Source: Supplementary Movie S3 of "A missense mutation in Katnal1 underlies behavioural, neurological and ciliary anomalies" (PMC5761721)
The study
The authors characterise mice homozygous for Katnal1 1H, a point mutation (leucine to valine at residue 286) in the microtubule severing enzyme KATNAL1. They examine behaviour, brain structure, neurons and the motile cilia of the ependymal cells lining the brain ventricles.

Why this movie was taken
It is part of the set of live recordings of motile cilia used to examine ciliary beating and appearance. It shows the ependymal lining of the lateral ventricle in a 250 µm vibratome slice of brain from a postnatal day 2 Katnal1 1H/1H mouse. Companion movies show a wild-type slice and other mutant slices. Single greyscale panel, with no fluorescent marker described and no printed labels, clock or scale bar. The file has 500 frames of 196 by 116 pixels; the frame interval and pixel size are not stated in the text available. No structure is labelled in the frames.

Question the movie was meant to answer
What do the cilia in this mutant slice look like, and how, if at all, do they move?

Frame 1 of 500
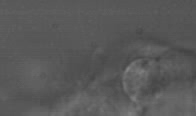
This is the ependyma, the epithelium lining the lateral ventricle, kept alive in a brain slice from a two-day-old Katnal1 1H/1H pup. Mature ependymal cells carry tufts of motile cilia, each built on a 9+2 microtubule axoneme. Dynein arms slide the doublets past one another to bend the cilium, and coordinated strokes move cerebrospinal fluid along the wall. At P2 this lining is still maturing (the change to motile, multiciliated cells runs from about P0 to P10, PMC8100185), so sparse or short cilia need not mean a mutant defect. KATNAL1 is a katanin-family ATPase that severs microtubules; the L286V change could plausibly alter how axonemes or the basal bodies beneath them are built, or how the microtubules that help position those basal bodies are organised. The recording tests whether ciliary form and beating are changed.

Here the tissue meets the clear ventricular fluid along an uneven border, and a rounded, granular body with a sharp rim sits close to it. That body is probably a bulging or loosened cell, though a swollen cell protrusion is possible. A small pale spot stands in the fluid beside it and could be the end of a cilium or a particle. A faint dark line running from above the body could be a cilium or simply the tissue edge. No ciliary tuft is clearly resolved without a label, and one frame cannot say whether anything beats.

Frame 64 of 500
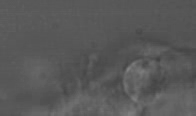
A cilium, or a clumped bundle, on this mutant ependyma is probably swinging toward the rounded body and back. Its pale, blunt end crosses the fluid to that body's near shoulder in roughly the first 12 frames, is lost or faint there for about 20, then emerges, swings away over about 20 more and lingers. Return over similar ground, while the tissue beneath barely shifts, fits axonemal bending driven by dynein better than slice drift or a particle in one-way flow. If so, the L286V change has not abolished motility here, though without a frame interval there is no beat frequency.

By the current frame the blunt end tops a pale, nearly upright shaft that runs down toward the wall, and it looks broader than that shaft. That could be a swollen tip, but a cilium curving through the focal plane would look similar. Fainter processes along the same stretch of wall also change posture, probably neighbouring cilia.

The rounded body keeps its shape and shifts by only about 3% of its diameter. The dark line above it holds its place, so it is more likely tissue edge than a beating cilium.

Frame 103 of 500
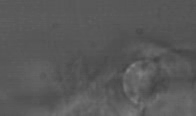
The blunt-ended cilium, or clumped bundle, makes a second approach to the rounded body. Its end stays almost still above the upright shaft for the first few frames, then advances in a shallow arc, crosses the fluid in about 15 frames and is lost above that body's near shoulder well before the current frame. Repetition of the first approach fits dynein-driven bending about an anchored base, strengthening the case that motility survives the L286V change. The shaft is too faint to follow once the end moves, so a tethered fragment rocked by flow is not excluded.

The end stays blunt as it travels, which favours a real swelling at the tip over a cilium merely curving through focus. Disturbed axoneme assembly or transport could produce one, but so could slice damage.

Once the end has gone, fainter upright processes stand farther from the rounded body, while a slanting band lies low beside it. These may be neighbouring cilia at other stroke phases; synchrony and speed remain unmeasurable. The tissue and rounded body hardly shift, so drift does not explain the sweep.

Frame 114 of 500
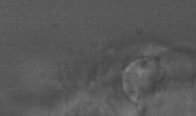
The swollen-ended cilium, or clumped bundle, now swings back a second time. Its blunt end emerges from above the near shoulder of the rounded body, where it was lost earlier, and moves steadily away from that body, out over the fluid. A second reversal along much the same ground further weakens a free particle as the explanation, since one-way flow would not keep bringing it back, though a tethered fragment rocked by local flow could do this. Alternating dynein activity on opposite sides of an axoneme would produce such a reversal. Which direction is the power stroke cannot be told.

A dark arch over the rounded body seems to meet the end as it emerges. That could mean the shaft is rooted on the body's far side, but a line there has held its place while the end moved, so tissue edge is likelier.

Along the wall, short slanting streaks appear and fade within a few frames while the tissue stays nearly still, probably neighbouring cilia passing through focus. Their changes do not visibly match this sweep, but coordination cannot be judged.

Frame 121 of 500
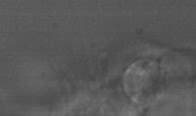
The swollen-ended cilium, or clumped bundle, is probably nearing the end of its swing away from the rounded body. Its blunt end advances quickly at first, then slows and dips slightly toward the wall. The braking comes as the end approaches its upright posture of frame 64, so the shaft is probably losing its lean toward the body before dynein activity switches sides, although a tethered fragment in slackening flow could also slow.

A dark, near-upright streak now lies beneath the end and points toward the wall beside the rounded body. If it is the shaft, it favours a base there over a root on the body's far side, but another cilium could lie in the same line of sight.

Farther along the wall, faint streaks lean away from the rounded body while others nearer it lean toward it, as if splaying from one patch of epithelium. They may belong to one tuft with cilia at different stroke phases, or with poorly aligned basal bodies. Uneven alignment would also be expected in immature P2 ependyma, so it cannot be assigned to the mutation.

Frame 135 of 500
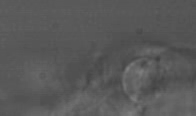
The swollen-ended cilium, or clumped bundle, does not start a new broad sweep toward the rounded body. Its end lingers over the fluid, close to where it had slowed, while its outline and the streaks around it blur into faint curved shapes. A near-upright process then sharpens there and shifts slightly farther from the body. A dwell between strokes, with small bends or movement through focus, would fit, but the end is too faint midway to be sure it is the same cilium throughout.

A broken dark line now runs from this end down to the wall, supporting a root on the near side of the rounded body, though farther from it than first suggested. Fine upright streaks appear beside it, probably neighbouring cilia of one tuft in a similar posture, so the earlier splay was at least partly transient rather than fixed basal-body misalignment. The slanting band beside the body fades meanwhile, and the tissue barely moves. None of this yet distinguishes a mutant beat from an immature one.

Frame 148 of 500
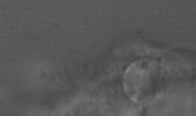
The swollen-ended cilium, or clumped bundle, now leaves its dwell and begins another swing toward the rounded body. Its blunt end creeps at first, then covers most of the distance in the later part of the interval and sits above the body's near side. This slow start and faster travel fit dynein activity switching sides and building a new bend. A third approach over similar ground supports repeated beating in this mutant slice, although a tethered fragment rocked by flow could still do the same.

The dark line to the wall fades, returns in almost the same place, then disappears, without clearly tilting to follow the end. That weakens the earlier reading of it as this cilium's shaft; it may be a neighbour.

Farther along the wall, fine streaks appear leaning away from the body as the end approaches it. They are probably cilia at another stroke phase, which could reflect a travelling wave, poor alignment or immaturity.

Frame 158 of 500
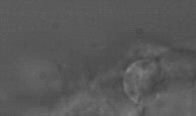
The swollen-ended cilium, or clumped bundle, is finishing its swing toward the rounded body. Its blunt end creeps farther over that body's near shoulder, slower than in the fast phase just before, then dims into the pale zone above it. It was lost near here on the earlier sweep, so the stroke seems to return to a similar limit, as expected if the shaft bends as far as it can before dynein activity switches sides. A tethered fragment could still do this.

Farther along the wall, neighbouring cilia resolve best midway through the interval: fine, long shafts leaning away from the rounded body and converging toward one patch of wall. They curve and fade within a few frames, leaving short upright streaks nearer the body. Their shared base is stronger evidence for true cilia than the blunt end alone. They lean opposite to the swollen end's travel, so the two are probably out of phase, but a metachronal wave, misalignment or immaturity could each explain that.

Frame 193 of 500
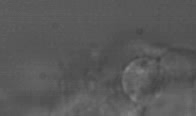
The swollen-ended cilium, or clumped bundle, begins a third swing away from the rounded body. Its blunt end stays faint above that body for the early part of the interval, emerges at the near shoulder, then crosses the fluid at a nearly even pace, dipping slightly toward the wall by the current frame. The pause and reversal at a similar limit repeat the earlier cycles, supporting dynein-driven bending in this mutant slice. The previous outward swing began about 70 frames before, but without the frame interval that gives no beat frequency, and a tethered fragment rocked by flow remains possible.

Before the end emerges, neighbouring shafts lean toward the rounded body and a pale band beside it bows upward. The band then flattens as the end departs, so it is more likely another cilium or bundle than the swollen one's shaft. The neighbours' switch from leaning away suggests they beat too, though not visibly in step. The rounded body first shifts slightly away from the departing end, then moves back toward it, so it does not simply follow the swing.

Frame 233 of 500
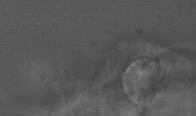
The swollen-ended cilium, or clumped bundle, reaches its outer limit, turns back with little pause, and makes another swing toward the rounded body. Its blunt end creeps at first, then rises in a shallow arc and gains speed, ending above the body's near shoulder. This fourth approach strengthens the case for repeated dynein-driven bending in the mutant slice, although a tethered fragment in oscillating flow still fits. The turn is quicker and the approach more gradual than last time, so the rhythm may be uneven; immaturity, local load or the mutation could each cause that.

The pale band beside the body lies low midway through, then steepens as the end arrives. Because it has now risen with an approach again, my earlier view that it is more likely another cilium is less secure; it could be part of the same bundle. Separately, an upright shaft appears briefly farther along the wall, probably a neighbour out of step. The rounded body barely moves.

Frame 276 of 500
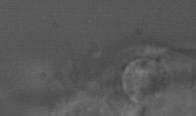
The swollen-ended cilium, or clumped bundle, completes its swing toward the rounded body and makes a fourth swing away. Its blunt end first sinks over the near shoulder, reverses, crosses the fluid quickly, then slows and finally dips slightly back toward the body. This outward swing follows the previous one by roughly 75 frames, against about 70 for the gap before, so the rhythm may be steadier than I suggested.

The end returns closer to the wall than it approached, unlike the earlier reversals, which ran over much the same ground. Such a loop resembles the extended effective and lower recovery strokes of other motile cilia, making the approach possibly the effective stroke, although projection or a tethered fragment could mimic it.

Near reversal, a pale strand links the end to the wall on the near side, probably its shaft. A short slanting band remains there after the end departs, so other cilia probably contribute. Neighbouring fine shafts meanwhile splay away from the body, still without visible synchrony.

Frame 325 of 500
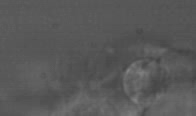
The swollen-ended cilium, or clumped bundle, completes a fifth approach to the rounded body and begins another swing away. Its blunt end, faint in transit, crosses most of the fluid early, lingers over the near shoulder for nearly half the interval, then emerges again and is well out over the fluid by the current frame. A quick stroke, a dwell and a reversal again fit dynein activity switching sides.

As the end arrives, a pale arch with a dark outer edge rises from the near-side wall and bends over to meet it for several frames. This is the bent shaft, rooted on the near side, and it makes a tethered fragment unlikely.

The end starts this return almost level with its approach, which weakens my earlier reading of a looped effective and recovery stroke. The arrival comes about 60 frames after the last one, against about 80 before it, so the rhythm is somewhat uneven.

Separate fine strands beside the body steepen, flatten, steepen and flatten again during the single dwell. This favours independently moving neighbouring cilia, perhaps beating faster, over parts of one bundle.

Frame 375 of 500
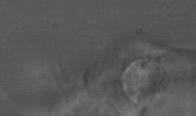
The swollen-ended cilium, or clumped bundle, completes its swing away from the rounded body, turns back promptly and makes another approach. Its blunt end moves out quickly, slows at the outer limit, then crosses the fluid in about 15 frames, lingers over the near shoulder and is just starting out again. This arrival follows the previous one by about 60 frames, so cycles have ranged from roughly 60 to 80, as expected of repeated dynein-driven bending. Outward and return paths lie at nearly the same height, again giving no support for a looped stroke.

At the outer limit a thin, upright shaft briefly joins the end to the wall directly below. With the arch seen on the last approach, this shows a cilium that stands erect at one limit and leans over the rounded body at the other. Its foot-to-end distance looks shorter upright than leaning, so the beat plane is probably tilted to the image.

As the end arrives, a long slanting band runs from the near-side wall almost to it. A sharper strand then lies lower while the end barely moves, so another cilium may overlap there.

Later a dark process by the wall curves, and fine shafts farther along lean away from the body. These neighbours probably bend too, without visible synchrony; immaturity could explain that as readily as the mutation.

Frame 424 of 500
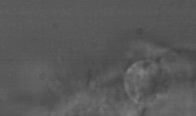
The swollen-ended cilium, or clumped bundle, completes another full cycle, so repeated dynein-driven bending still fits best in this mutant slice. Its blunt end leaves the near shoulder of the rounded body quickly, slows toward its outer limit, turns back, crosses the fluid in under 20 frames and settles over the shoulder again. This arrival comes about 55 frames after the last, the shortest cycle so far.

The approach now arcs clearly farther from the wall than the outward swing. That revives the possible looped effective and recovery stroke, though only the slow fourth approach showed as large a loop, so it is not a fixed feature of this beat.

The slanting band beside the body is distinct both when the end is far out and when it has returned, so it is not simply this cilium's shaft; neighbouring cilia are likelier. Fine curved shafts farther along fan out during the approach and then fade. The rounded body is displaced slightly as the end arrives, perhaps by ciliary contact or flow.

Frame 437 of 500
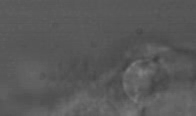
The swollen-ended cilium, or clumped bundle, stays at the rounded-body end of its swing, as in earlier dwells. Its blunt end is faint but remains at the near shoulder, creeping only slightly back toward the fluid by the current frame. No broad outward swing has begun.

Neighbouring processes keep changing during this dwell. A dark, near-upright one beside the wall tilts toward the rounded body while its lower end holds its place, then fades, leaving several faint upright streaks farther along. The slanting band meets the same patch of wall, separates into strands, and briefly sharpens into one strand close to the body before blurring. Tilting about a fixed foot fits anchored cilia bent by dynein, and movement while the swollen end pauses favours independent neighbours over its own shaft. The rounded body shifts slightly toward them, perhaps through contact or flow.

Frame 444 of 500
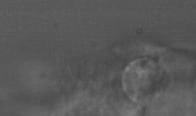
The swollen-ended cilium, or clumped bundle, ends its dwell and starts another swing away from the rounded body. Its blunt end, faint at the near shoulder, creeps outward at first, then covers more ground with each frame, rising slightly from the wall. A gradual start that builds speed fits dynein activity switching sides and beginning to unbend a leaning shaft. The rounded body shifts slightly the same way, consistent with either ciliary pull or shared flow.

Neighbouring shafts sharpen briefly into a V with a common foot on the wall, then one dark shaft slants toward the body and fades. They change posture within a few frames while the swollen end has barely moved, again favouring separately bending, perhaps faster, cilia. Synchrony still cannot be judged.

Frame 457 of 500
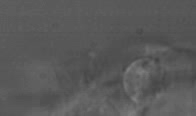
The swollen-ended cilium, or clumped bundle, carries its swing away from the rounded body well out over the fluid and slows as it nears its usual outer limit. Its blunt end moves fastest at the start of the interval, falls to roughly half that pace, then dips toward the wall without turning back. This repeats the braking of earlier outward swings, which comes as the shaft straightens toward its upright posture rather than at its greatest bend.

Fine shafts by the wall open into a V, curve, then give way to a dark, near-upright process below the end. Together they make a broken line to one patch of wall, again compatible with a near-side root, although a neighbour in line is equally possible. A dark slanting band appears low beside the body, probably another cilium.

The rounded body eases back, opposite to the end's travel, so one flow carrying both is less likely than I suggested; elastic recoil or pushing by neighbouring cilia could explain it.

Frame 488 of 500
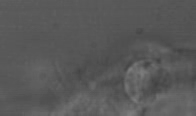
The swollen-ended cilium, or clumped bundle, turns back after a short pause at its outer limit and makes another approach to the rounded body. Its blunt end barely moves at first, crosses most of the fluid in 10–15 frames, then slows and dims as it descends onto the near shoulder. It arrives about 64 frames after the last approach, within the range of earlier cycles. Repeated bending driven by alternating dynein activity still fits best in this mutant slice.

The neighbouring shafts, meanwhile, lean toward the body, stand upright, then appear as fine shafts leaning away farther along the wall, out of step with the approach. A small pale spot at the wall stands out late on; it has stayed in the same place throughout, so it is part of the wall surface near the cilium's foot rather than a moving tip. The rounded body shifts slightly away from the arriving end, as on the previous approach; contact or a pulse of flow could push it.

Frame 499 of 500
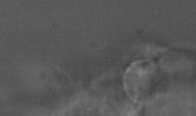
The swollen-ended cilium, or clumped bundle, stays in its dwell over the rounded body as the recording ends. Its blunt end grows faint in the pale zone at the near shoulder, and no outward swing has begun.

Neighbouring cilia keep moving meanwhile: several fine, curved shafts sharpen for a few frames, leaning away from the body and converging on one patch of wall, then blur. This again favours separately bending, possibly faster cilia. The small pale spot at the wall is less conspicuous while they sharpen, but it keeps its place. The rounded body eases back toward the near side, perhaps recoiling after the approach.

Overall, cilia in this mutant slice very probably beat, without visible synchrony, and one of them, or a small clump, carries a swollen end on a shaft rooted in the wall. Whether the tip or rhythm reflects L286V, immaturity or slicing needs the wild-type comparison and a known frame interval.

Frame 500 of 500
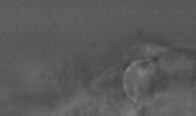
The mutant ependyma does not visibly change over this single frame. The swollen-ended cilium, or clumped bundle, is still in its dwell: the pale zone over the near shoulder of the rounded body keeps its form, no blunt end emerges over the fluid, and the rounded body holds still. The faint neighbouring shafts farther along the wall soften slightly, but by no more than frame-to-frame flicker, so I would not call it a beat.

That stillness is uninformative about motility, because one frame is a tiny part of a cycle that has been lasting about 57–83 frames and includes long pauses. The recording simply stops before the next outward swing, so the last cycle is incomplete. The overall reading stands: cilia here very probably beat, without visible synchrony, and the swollen end belongs to one cilium or a clumped bundle anchored in the wall.

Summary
Ependymal cells lining the lateral ventricle carry tufts of motile cilia. Dynein slides the axonemal microtubules to bend each cilium, and coordinated strokes move cerebrospinal fluid. In this P2 Katnal1 1H/1H slice, the wall and a rounded cell or swollen protrusion stay almost in place while fine processes on the fluid side keep changing posture, which fits beating cilia rather than drift. The most traceable structure is a blunt-ended cilium or clumped bundle. It is already approaching the rounded body when the recording starts, and it then makes seven full cycles: out to its limit near frames 67, 133, 200, 268, 339, 399 and 460, and back over the body's shoulder by about 82, 150, 233, 295, 357, 414 and 478. Successive arrivals are 57–83 frames apart, about 67 on average. The shaft is upright at the outer limit (60–66, 337–338) and arches toward the body on the approach (286–292). It often dwells over the body's shoulder, and the recording stops during a dwell. Neighbouring shafts lean, stand and splay from shared patches of wall (clearest around 150–154, 249–261, 424–442 and 496), sometimes while the blunt end pauses.

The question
Largely answered. Cilia in this mutant slice very probably beat: fine shafts tilt about a fixed foot (424–432), and one blunt-ended shaft swings repeatedly between upright and a lean over the rounded body. Its blunt end is broader than the shaft below it, as a swollen tip would be, and the authors' legend describes this recording as showing cilia with a swollen tip, seen in a small proportion of mutant cilia. Neighbouring cilia look thin, resolve only intermittently and show no visible synchrony. The L286V change therefore probably does not abolish motility here, and a swollen tip does not prevent bending. The shaft is clear only at some postures, so one cilium cannot be told from a tight clump. Without frame interval or pixel size, neither beat frequency nor cilium length can be given. This movie alone cannot separate mutation from P2 immaturity or slicing damage.

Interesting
1. The blunt end keeps its shape through seven cycles, about one and a half to two times as wide as the shaft, so a swollen tip is the best reading; clumped tips or attached material could look similar. Why it swells is unknown. Elsewhere, mouse tracheal cilia lacking IFT140 have swollen tips (PMC12065702), germ cells lacking KATNAL1 build sperm axonemes with missing or extra doublets (PMC10690054), and katanin helps seed the central microtubules of cultured ependymal cilia, though a role for KATNAL1 there is untested (PMC8490363). Electron microscopy with blinded tip counts in wild-type and mutant littermates would test assembly against transport.

2. Streaks from neighbouring shafts recur every 30 or so frames, roughly twice per cycle of the swollen-ended cilium. The neighbours may beat about twice as fast, with a loaded tip slowing this one, or several cilia of similar rhythm may be out of phase. I am fairly confident that their timing differs, but not of the cause. Calibrated high-speed imaging, basal-body polarity staining and older mice would help.

3. The blunt end swings between upright and one side only, and its path is usually the same in both directions; clear loops appear in just two approaches (205–233 and 402–414). The rounded body may limit or load the stroke. It shifts by up to about 3% of its diameter, but not at a consistent phase of the swing, so any mechanical link is unproven. Tracer beads would map the flow, and membrane and viability dyes would identify the body.

